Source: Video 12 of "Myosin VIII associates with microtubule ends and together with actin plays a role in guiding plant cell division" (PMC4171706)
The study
Plant cells divide with a phragmoplast, a structure of microtubules and actin filaments that builds the new cell plate. The authors use live imaging and genetics, mainly in the moss Physcomitrella patens, to ask what actin and class VIII myosins do in it.

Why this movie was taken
It compares dividing apical protonemal cells in a control (top row) and with 25 µM latrunculin B (LatB, bottom row), a drug that depolymerises actin. Plants were treated for 2 h beforehand and kept in the drug during imaging. The line lacks all five myosin VIII genes and expresses Myo8A-GFP (three GFP copies; green) and mCherry-tubulin (microtubules; red). Columns, judged from the merge colours: Myo8A-GFP in grey, mCherry-tubulin in grey, merge. Chloroplasts, large globular bodies, autofluoresce in the GFP channel. Spinning disc confocal, single focal plane, one frame every 2 s; printed clock 0 to 300 s. Scale bar 5 µm.

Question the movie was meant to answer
How do Myo8A-GFP and the phragmoplast microtubules, including those at its periphery, behave over time with and without the drug?

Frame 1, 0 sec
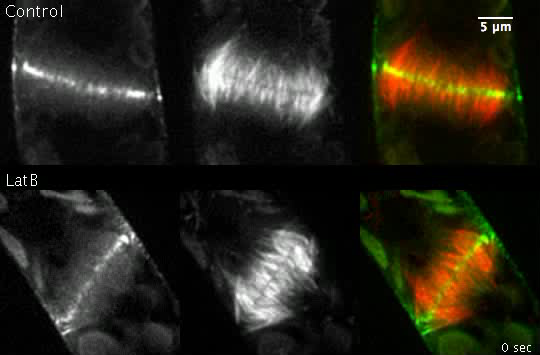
Both apical cells are in cytokinesis, late in phragmoplast expansion. Two opposed sets of microtubules, shown by mCherry-tubulin, flank the midzone, where vesicles are delivered and fuse into the cell plate. In plants generally, the phragmoplast grows outward by adding microtubules at its edge and losing them behind, until the plate meets the parental wall at the cortical division site. Myosin VIII is an actin-based motor, and as Myo8A-GFP is the only class VIII myosin here, its position may show where it could link actin and microtubules to steer that edge. LatB tests which of these behaviours need actin filaments.

In the control, Myo8A forms a sharp line along the midzone, strongest toward its ends, and separate cortical spots lie just beyond each end, so the division site is already marked while a small gap remains. Microtubules stand mostly parallel to one another and are densest toward the edges. In the LatB cell, Myo8A still reaches the midzone and cortex, so neither location strictly requires intact actin if the drug worked fully. Its line is fainter over a diffuse haze, its cortical signal is more scattered, and peripheral microtubules look bent and less ordered. With one cell per condition, stage differences could contribute.

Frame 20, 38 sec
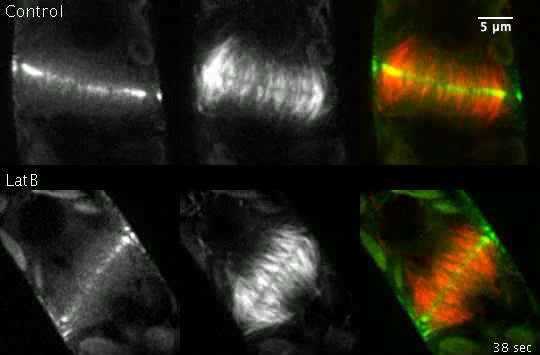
The control phragmoplast is shifting its material from the older centre to its edges while its reach barely changes: its dense edges move less than 0.2 µm. Central microtubules thin by about a tenth into separate bundles, as expected if microtubules are lost where the plate has formed, and mid-plate Myo8A fades while both ends stay strong, so bleaching alone is unlikely. The second edge is already probing its gap. Fine microtubules reach into it from 0 s, and Myo8A specks span from the line toward the cortical spot until about 22 s. By 30 to 38 s the specks have gone, leaving curved microtubules beside a gap almost empty of Myo8A. The two sides may thus link briefly and let go, although no capture or pulling is visible.

In LatB, the midzone Myo8A becomes more beaded without clearly fading, and cortical spots persist at both ends. Peripheral microtubules rearrange, with a hooked bundle at one edge giving way to straighter, slanted ones, and the other edge advances about 0.5 µm. Dynamics and outward growth therefore continue in the drug. The centre has not begun to clear, perhaps because this cell is at an earlier stage.

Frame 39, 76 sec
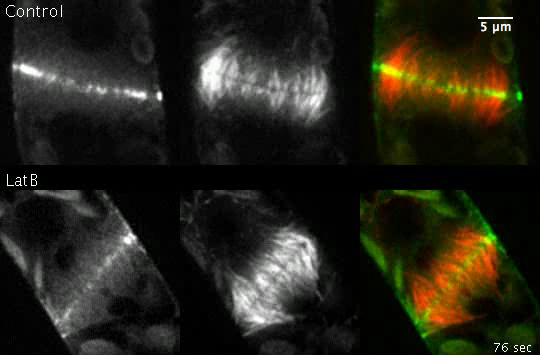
The control phragmoplast is probably making its first contact with the cortical division site, at one edge only. There the Myo8A midzone line and the cortical spot, separated by a small gap at 38 s, draw together from about 50 s and are nearly continuous by 76 s, with a narrow waist still between them, while a gap persists at the opposite end. The main microtubule mass barely advances, so Myo8A bridges the last stretch ahead of the dense bundles; whether it pulls the edge in or accumulates on arriving plate membrane cannot be told. Central microtubules keep thinning into sparse bundles, consistent with continued disassembly behind the edges.

In LatB, Myo8A spots at one cortical end condense into a compact cluster from about 58 s while those at the other dim; the beaded midzone line keeps its strength. Beside the cluster, bundles from the two sides of the plate bend in toward it, so this edge shows some focusing on the division site. Other microtubules stray, including one that loops past the flank, and the edge arrays splay. Actin may help keep peripheral microtubules aimed, but neither their growth nor Myo8A clustering here depends on it if the drug worked fully.

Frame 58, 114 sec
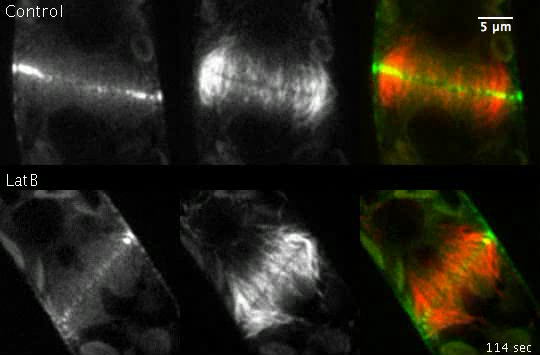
The control phragmoplast is now closing its second gap. A thin Myo8A bridge links the line to the cortical spot at about 100 to 110 s and then weakens, so contact here is still tentative at 114 s; at the first edge only a slight waist remains. The dense microtubules have followed by less than 0.5 µm, which again places Myo8A in the last stretch ahead of them. Microtubules at both edges gather into arrays that bow outward toward the cortex. The distinct central bundles give way after about 102 s to a finer, dimmer array, probably through continued turnover, though a slight focus shift could contribute.

In LatB, the midzone Myo8A line now fades, and the centre is thinning, so disassembly behind the edges is under way despite the drug. The balance of central to edge microtubules resembles the control's at 0 s, which points to an earlier stage. Next to the persistent Myo8A cluster, a thick bent bundle builds from about 80 s; its two arms come from opposite sides of the plate and meet at the cluster. At the other edge, bundles stay splayed around scattered Myo8A spots. Focusing thus occurs at one edge without intact actin, and is poorest where Myo8A is scattered.

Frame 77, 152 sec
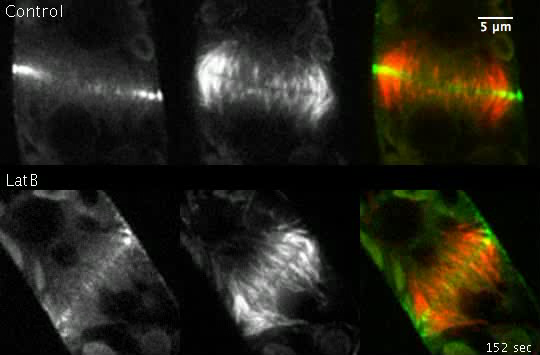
The control phragmoplast has now probably joined the division site at both edges in this plane: the second Myo8A bridge, tentative at 114 s, holds from about 140 s, although a narrow waist still separates bar from cortical spot. The dense microtubules catch up with it, advancing about 0.7 µm at this edge, and its opposed bundles begin to form a chevron pointing at the junction. Myo8A thus spans the gap first and the microtubule array follows. Myo8A is concentrated in the two attached ends while the mid-plate line breaks into faint patches; microtubules likewise become sparse in the middle and dense at the edges. They persist after contact, so contact does not trigger their immediate disassembly; they may still be supplying material to finish the plate.

In LatB, the compact Myo8A cluster spreads along the cortex into a main focus and smaller spots, so actin may help hold the motor in a tight focus. The bent bundle beside it opens into a looser fan, still centred near the cluster. At the opposite edge, two groups of bundles from either side of the plate now flank the cortical Myo8A spots, but at a wide angle. The midzone Myo8A stays beaded and weak while the centre keeps thinning.

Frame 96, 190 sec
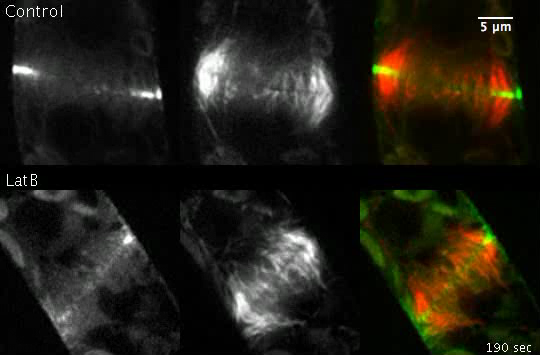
The control phragmoplast is in late disassembly, with its remaining microtubules concentrated at the two attachment sites. Central bundles keep disappearing: only faint remnants are left in the half nearer the first edge, while the half nearer the second still holds short bundles, so clearance is uneven along the plate. At the second edge the opposed microtubule sets form a clear chevron whose apex lies on the Myo8A bar, as if their midzone ends, normally plus ends (PMC4410512), were drawn toward or held at the division site. The first Myo8A bar shortens and the mid-plate line nearly vanishes apart from a few beads, so the motor is now largely cortical. A thin microtubule runs from the first edge array obliquely away from the wall into one daughter cell, alongside a large dark body, perhaps the nucleus or a vacuole; it may be an early sign of the interphase array being rebuilt.

In LatB, the Myo8A spots at one end coalesce again into a compact focus, while those at the other dim, so clustering recovers without intact actin. Bundles from both sides of the plate still meet at the compact focus, but long, ragged arms splay back from it, and the other edge is wider still. The centre thins patchily.

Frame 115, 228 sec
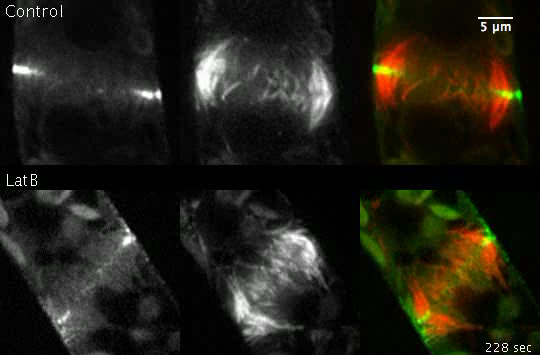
The control cell is clearing the phragmoplast remnant behind the attached plate, while both edge arrays outlast it. The short parallel bundles left in the half nearer the second edge become sparse, tilted, crossing microtubules. A slanted bundle also separates from the inner side of the first edge array from about 208 s. Survivors probably lose alignment as their neighbours and midzone crosslinks disappear. The first array tightens into a crescent and the second keeps its chevron, both centred on nearly unchanged Myo8A bars, which fits stable anchorage at the division site. The thin microtubule below the first edge shifts inward along the dark body and fades, so it was short-lived in this plane.

In LatB, the more splayed edge becomes more ordered: from about 200 s its bundles sharpen into two arms meeting at cortical Myo8A, which brightens into a short streak along the plate. Both edges now converge on Myo8A, through residual actin or an actin-independent route. Their arms remain more widely spread and ragged than the control's arrays. Fine microtubules still fill the centre, so clearance lags the control on the clock, as expected if this division was at an earlier stage when imaging began.

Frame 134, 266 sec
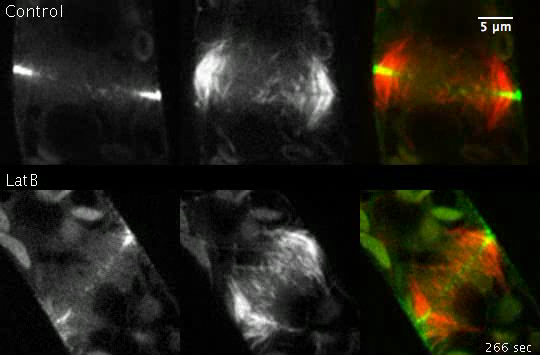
The control cell keeps dismantling its inner phragmoplast while both cortical edge arrays remain anchored. The slanted bundle beside the first edge array disappears by about 248 s, and the tilted microtubules in the half nearer the second edge collapse through a zigzag strand into small fragments. Myo8A bars at the cortex hold their position, with the second edge's chevron still pointing at its bar. The junction there consolidates: the narrow waist that had separated bar from cortical spot since they joined fills in at about 250 to 266 s. Faint Myo8A beads persist on the plate near the last microtubule fragments at roughly constant strength, so the motor has not left the mid-plate entirely; they may mark late plate remodelling.

In LatB, a weak beaded Myo8A line can still be followed inward from one persistent cortical cluster, while the streak at the opposite end breaks into spots and then re-forms by about 258 s. Actin loss thus probably makes Myo8A's focusing less stable at one end rather than impossible. Central microtubules dim but still span the midzone. Edge bundles at both ends meet at Myo8A, one as a rounded arc and the other as two widely separated arms, without the control's compact arrays.

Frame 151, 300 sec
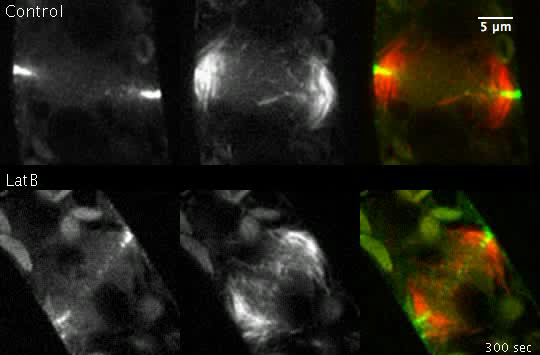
The control cell has almost emptied the phragmoplast's interior, leaving cortical edge arrays around two stable Myo8A bars. The short fragments are mostly gone, but from about 272 s one slanted bundle stands out where they lay and by 300 s forms a long, thin strand reaching toward the second edge array. Inner microtubules therefore do not all shrink together; this strand may be a stabilised survivor or new growth. The second edge keeps its chevron until the last few seconds, when it rounds off without its bar moving. A few weak Myo8A beads remain on the plate, mainly near that edge.

In LatB, central microtubules dim further but still partly span the midzone; their signal has fallen by about 60% since 0 s, as in the control, so disassembly is not clearly slower. One edge is a rounded arc over a compact Myo8A cluster; the other still has two arms meeting at a Myo8A streak, though its bundles fray. Both edges have also crept outward by 1.0 to 1.4 µm, about as far as the control's. In this pair, actin appears dispensable for Myo8A's arrival, microtubule turnover and the last expansion; its likelier role is to keep the edge arrays compact and Myo8A tightly focused.

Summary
The phragmoplast delivers material to the growing cell plate, while microtubules redistribute toward its edges until the plate joins the parental wall at the division site. In the control, Myo8A lines the midzone and already marks the cortex at 0 s. It bridges one edge from 50 to 76 s. At the other edge it bridges briefly at 100 to 110 s, then lastingly from about 140 s, with the junction filling in by about 266 s. Dense microtubules follow, advancing about 1 µm per side over the movie. The interior empties by 300 s, leaving compact crescent or chevron arrays around stable Myo8A bars.

With LatB, Myo8A also occupies the midzone and cortex, but its line is weak and beaded. One cortical cluster is compact for most of the movie; the other gathers and scatters. The edges still advance 1.0 to 1.4 µm, and the centre loses about 60% of its microtubule signal, as in the control. Edge bundles meet at cortical Myo8A, but with ragged, widely splayed arms.

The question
The movie answers this partly. In the control, Myo8A connects midzone to cortex at one edge (by 76 s), then the other (from about 140 s); peripheral microtubules follow and become compact arrays around its bars. With LatB, Myo8A still reaches both places and microtubules stay dynamic, but the midzone line is weaker, focusing is less stable at one end and peripheral arrays stay splayed (114, 190 and 300 s). This supports a role for actin in keeping edges compact and aimed, rather than in Myo8A's arrival or microtubule loss. In tobacco cells, disrupting actin also slowed late plate expansion by only about a quarter (PMC2490694). The movie does not show that Myo8A pulls or captures microtubules, or that the plate is misplaced. By its central microtubules, the LatB cell at about 114 s resembles the control at 0 s, so its later clearing is probably a matter of stage. One cell per condition, a single plane and unlabelled actin limit the comparison.

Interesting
First, the control's two edges connect more than a minute apart, and their microtubules persist for over 150 s afterwards. Each edge may attach independently, with microtubules then helping to mature the junction. I am fairly confident of the timing in this plane, less so of the function. Volumetric imaging with a plate-membrane dye, plus local microtubule depolymerisation after contact, would test it.

Second, Myo8A specks span the control's second gap in the first 22 s, beside fine microtubules, and vanish before the lasting bridge forms. The division site may be probed repeatedly before it holds. My confidence is moderate for the specks and low for the meaning. Faster imaging of Myo8A, microtubule plus ends and actin in the gap would test it.

Third, one long strand appears near the cleared control midzone after about 272 s, where a zigzag strand lay at 240 to 256 s. It may be a survivor, new growth or a filament entering focus; my confidence is low. EB1 imaging with photoactivated tubulin would separate old from new polymer.

Rounded, chloroplast-like bodies near the LatB phragmoplast brighten almost in place from about 200 s, so they are probably entering the focal plane rather than being carried along it. Moss chloroplasts can use microtubules as well as actin (PMC5045877), but this movie does not show such transport.

